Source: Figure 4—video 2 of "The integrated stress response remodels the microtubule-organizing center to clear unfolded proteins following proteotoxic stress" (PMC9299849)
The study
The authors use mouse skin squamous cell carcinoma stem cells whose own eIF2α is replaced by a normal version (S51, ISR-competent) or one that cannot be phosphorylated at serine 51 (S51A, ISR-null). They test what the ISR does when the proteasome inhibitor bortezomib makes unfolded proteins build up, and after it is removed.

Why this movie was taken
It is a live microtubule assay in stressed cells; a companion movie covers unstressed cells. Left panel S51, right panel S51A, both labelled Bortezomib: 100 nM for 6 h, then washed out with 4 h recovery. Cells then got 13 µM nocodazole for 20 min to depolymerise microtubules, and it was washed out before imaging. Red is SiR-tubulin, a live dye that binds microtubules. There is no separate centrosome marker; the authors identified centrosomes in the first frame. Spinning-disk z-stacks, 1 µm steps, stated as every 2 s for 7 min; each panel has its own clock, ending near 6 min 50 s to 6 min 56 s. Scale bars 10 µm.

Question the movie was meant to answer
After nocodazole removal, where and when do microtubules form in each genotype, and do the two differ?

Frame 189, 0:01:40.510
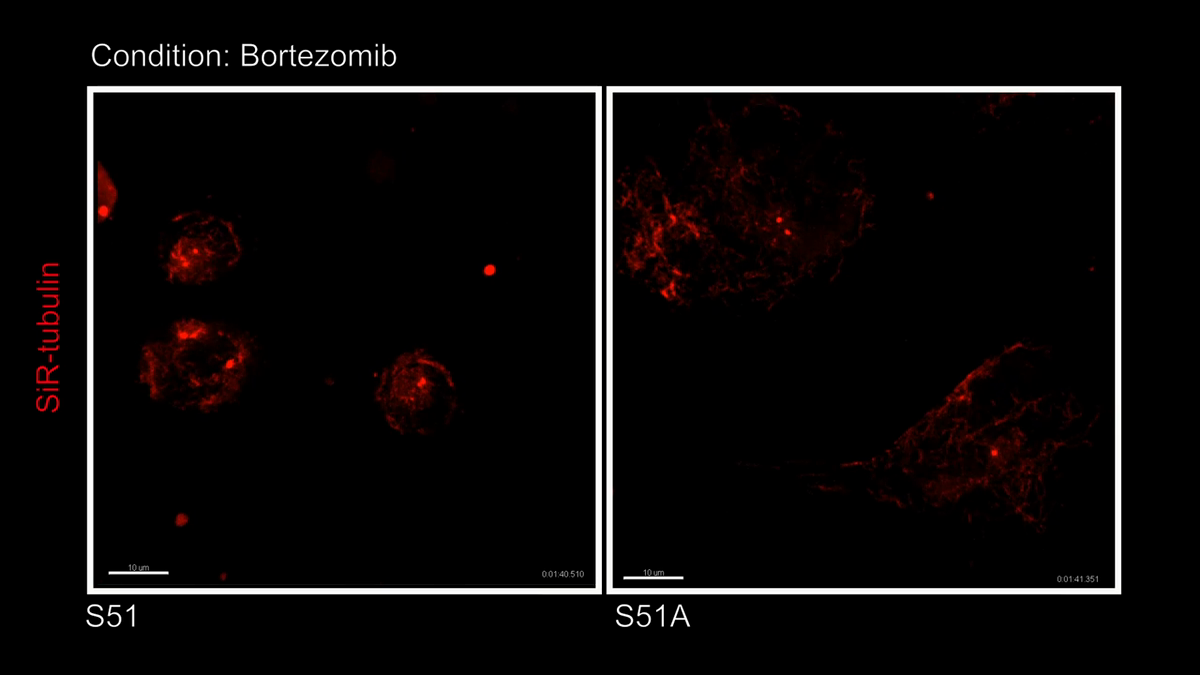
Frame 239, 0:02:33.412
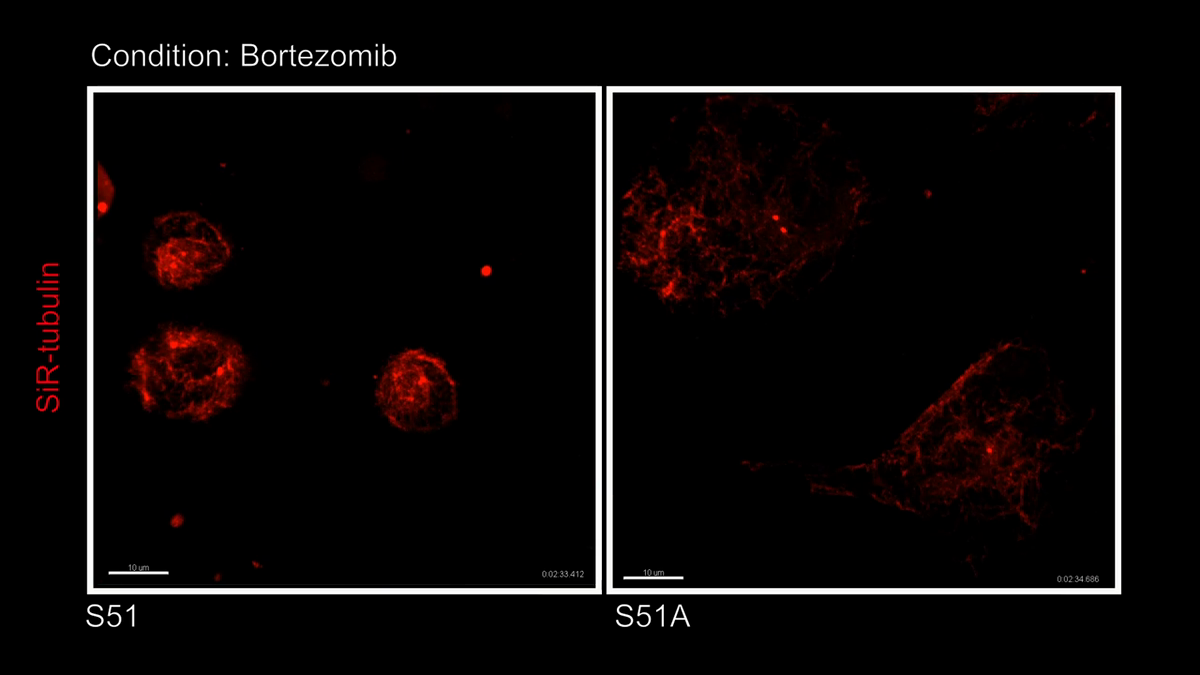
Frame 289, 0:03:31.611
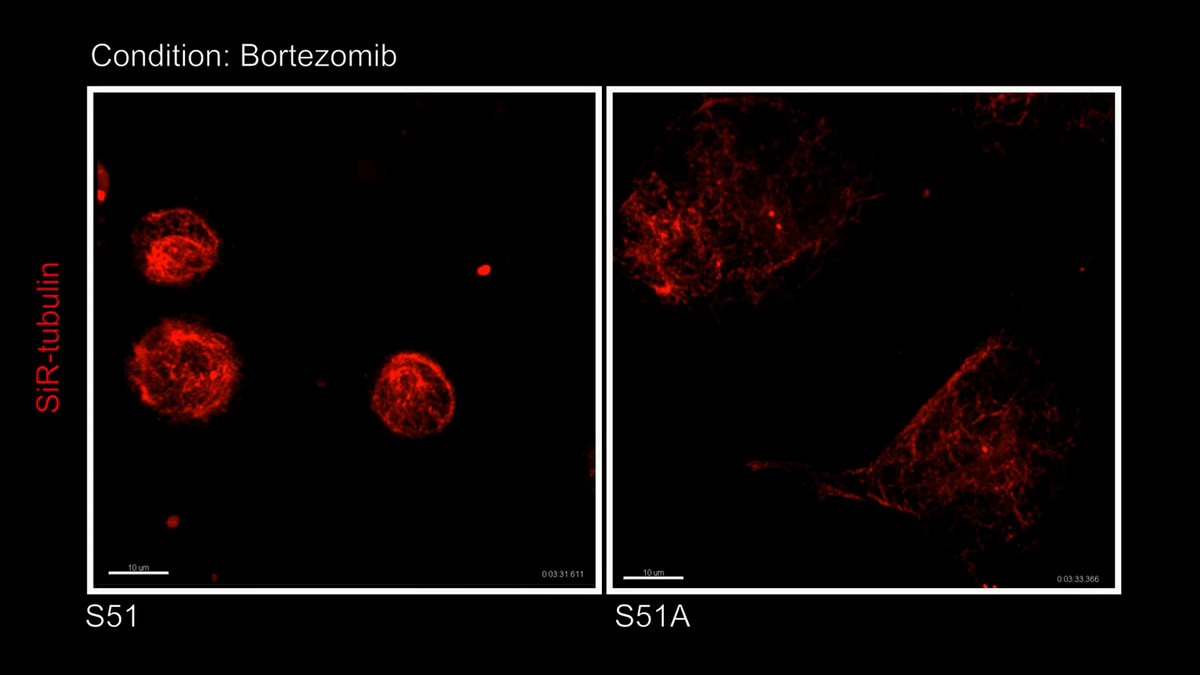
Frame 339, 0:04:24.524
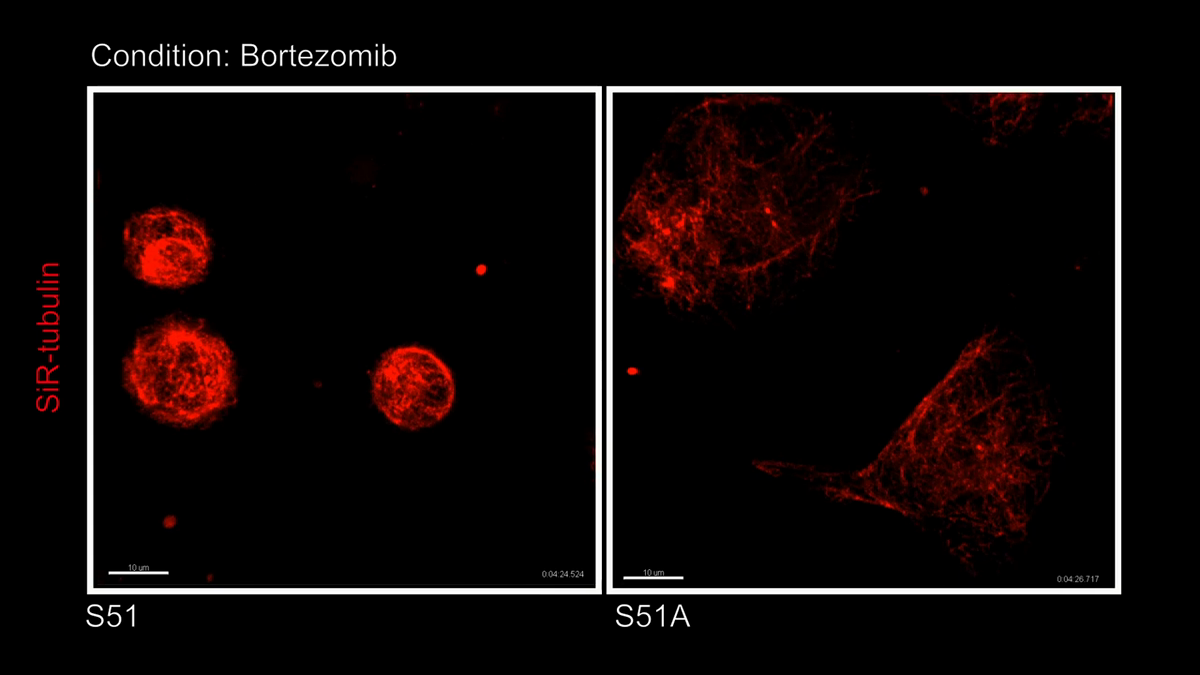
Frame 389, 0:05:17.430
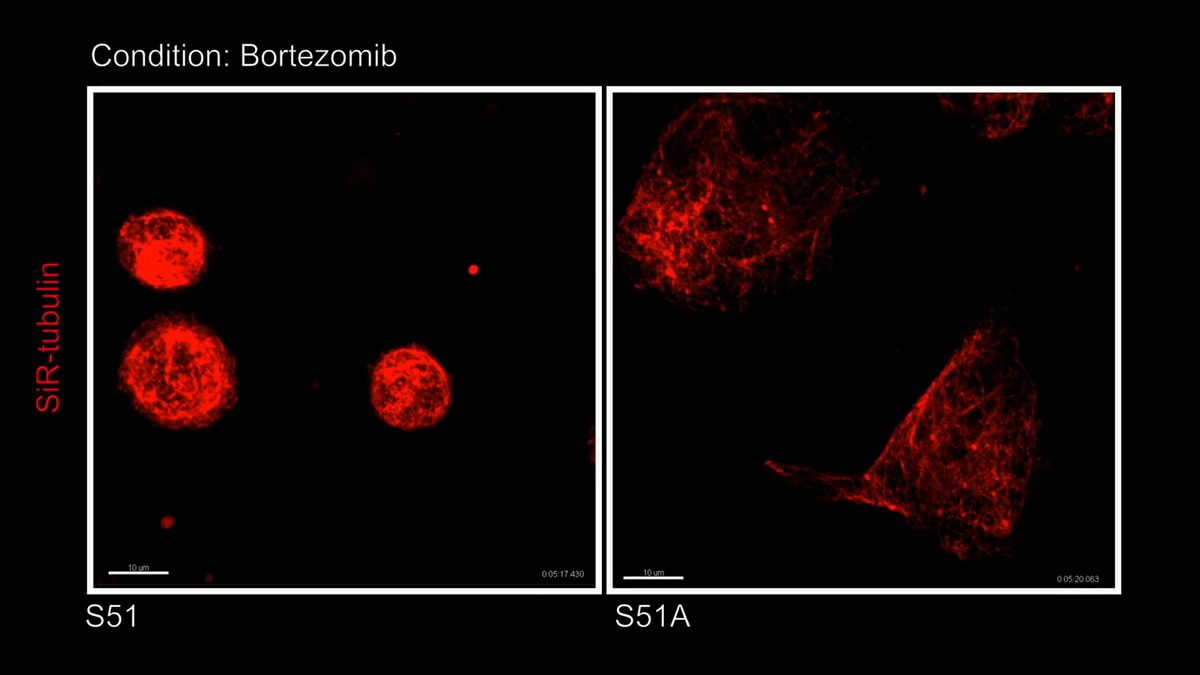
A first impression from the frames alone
The extension retracts after microtubules have regrown into it, as in adhesion release triggered by microtubule regrowth. The frames show faint filaments reaching further toward the tip by about 1:40 to 3:05 than at clock 0. The tip then creeps inward, and from about 6:00 it withdraws by some 15 µm, quickly and then more slowly. In other cells, microtubule regrowth after nocodazole washout drives focal adhesion disassembly through FAK and dynamin, the opposite order from contraction caused by microtubule loss. The notes considered mainly GEF-H1 contractility, but this sequence fits microtubules delivering a release signal to a tensed adhesion (inference). It is one cell, and ordinary tail retraction remains possible.

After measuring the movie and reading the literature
One contracting cell snaps back its tail
In one stressed skin-cancer cell, microtubules refill a long tail and about four minutes later the tail snaps back some 19 µm, but another edge of the same cell also pulls in before the snap, so this single case cannot separate a release signal carried by microtubules from ordinary contraction and tail release.

What cannot be tested comes first: this is 1 cell with 1 extension, and the movie has no adhesion, membrane or myosin marker, so cause is open.

The event itself is real. The lower S51A cell has a long process that at clock 0 already contains a few short filaments that survived nocodazole. At about 1:41-1:57 a new segment lights up 5-6 µm further out, and over the next three minutes the process fills with microtubules. Its tip creeps inward at 1.2, then 2.0, then 4.4 µm/min. Between 5:52 and 5:57 it lets go: 30 µm/min for half a minute, then about 11 µm/min, for roughly 19 µm. Drift is 2.2 µm in the opposite direction.

The first reader's order is therefore correct: microtubules, creep, release. But the right edge of the same cell also pulls in, by about 8.7 µm before the release and fastest in the last minute (6.3 µm/min), then eases outward by about 1.7 µm once the tail has gone (kymograph). That is how a contracting cell fixed at two ends should behave, and I infer contraction followed by tail release as the somewhat more economical account, at about even odds.

Several measurements go against it. The right edge is not shown to move first, because it cannot be measured reliably before about 110 s. A lower lobe expands until about 5:30. The withdrawal is fastest on its third step, not at once as in simple recoil. The other large S51A cell does not clearly contract, nor, by eye, do about 15 vehicle cells. Those same cells also count against regrowth alone being sufficient for retraction, though none has such an extension.

A source for contraction is plausible but untested. Nocodazole raises GEF-H1/RhoA contractility, the dye is docetaxel-based, and unlabelled docetaxel at 100 nM activates RhoA.

The paper does not describe this retraction in the passages read. It does link long ISR-null processes on large stable adhesions to poor microtubule-delivered turnover. Its zyxin movie shows a bortezomib cell withdrawing slowly without a snap, but the genotype label appears opposite to Fig 6B, so I do not use it to compare genotypes.

Adhesion release on microtubule regrowth is known, and targeted microtubules can act through GEF-H1 and myosin. This is one possible further case. The deciding test is paxillin plus membrane imaging of many such extensions, with ROCK against FAK inhibition, and a non-taxane tubulin label.

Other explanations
1. Microtubule-delivered adhesion release (the reader's idea), about 25%. For: the order is right (arrival 1:41-1:57, creep rising after about 2:40, release 5:52), and adhesion disassembly on washout is established elsewhere. Against: a 4 min lag, filaments already present at time 0, no adhesion marker, withdrawal of another edge before release, and regrowth without retraction in the other S51A cell and in vehicle cells (which lack such an extension). Microtubules regrow on the right side too and could loosen adhesions there. If they act by raising local contractility, as in PMC11217342, this rival merges with contraction.

2. Ordinary tail retraction unrelated to nocodazole, about 20%. For: 1 zyxin cell withdraws corners without nocodazole. Against: that is slower and without a snap, and its genotype label is unsafe.

3. Dying or photodamaged cell rounding up, about 4%. For: bortezomib, dye and illumination. Against: no blebbing, and the network stays filamentous to the end.

4. Imaging artefact, about 1%. Drift is opposite in sign and too small. A membrane left behind by retreating microtubules cannot be formally excluded.

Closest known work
Nearest opened: PMC11217342. It states that microtubule outgrowth after drug washout causes transient focal adhesion disassembly (citing Ezratty 2005), and shows that microtubules targeted to one adhesion and then withdrawn cause GEF-H1/myosin-driven sliding and disassembly; dynamin inhibition was not sufficient to block it. Same: microtubules arrive, then the attachment goes. Differs: adhesion marker, optogenetic control, HT1080 cells. Left as new here: only that one bortezomib-recovering ISR-null cell drops a long process minutes after washout.
Ezratty et al. 2005: known here only through citations; not opened.
PMC5476826 (opened, searched passages only): ACF7 guides microtubules to focal adhesions in keratinocytes, and adhesion turnover permits retraction; the search found no nocodazole washout passage.
PMC13559774 and PMC13751295 (opened): taxanes release GEF-H1 and cause contraction; neither tests this setting.
PMC7399486 (abstract only): GEF-H1-driven RhoA activation on microtubule disassembly.

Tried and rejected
Stage drift as the cause: rejected, 2.2 µm in the opposite direction. A first debris track failed (returned zero drift) and was redone. First tip measurements picked up the panel frame. Convex-hull area and the right-edge columns of checks were discarded as threshold-dependent or clipped by the panel frame. My earlier statement that the far edge moves first is withdrawn: it moves before the release, but its onset relative to the tip creep and to microtubule arrival is not measurable. Fig 6 video 1 as a clean S51A control: rejected because of the label conflict.

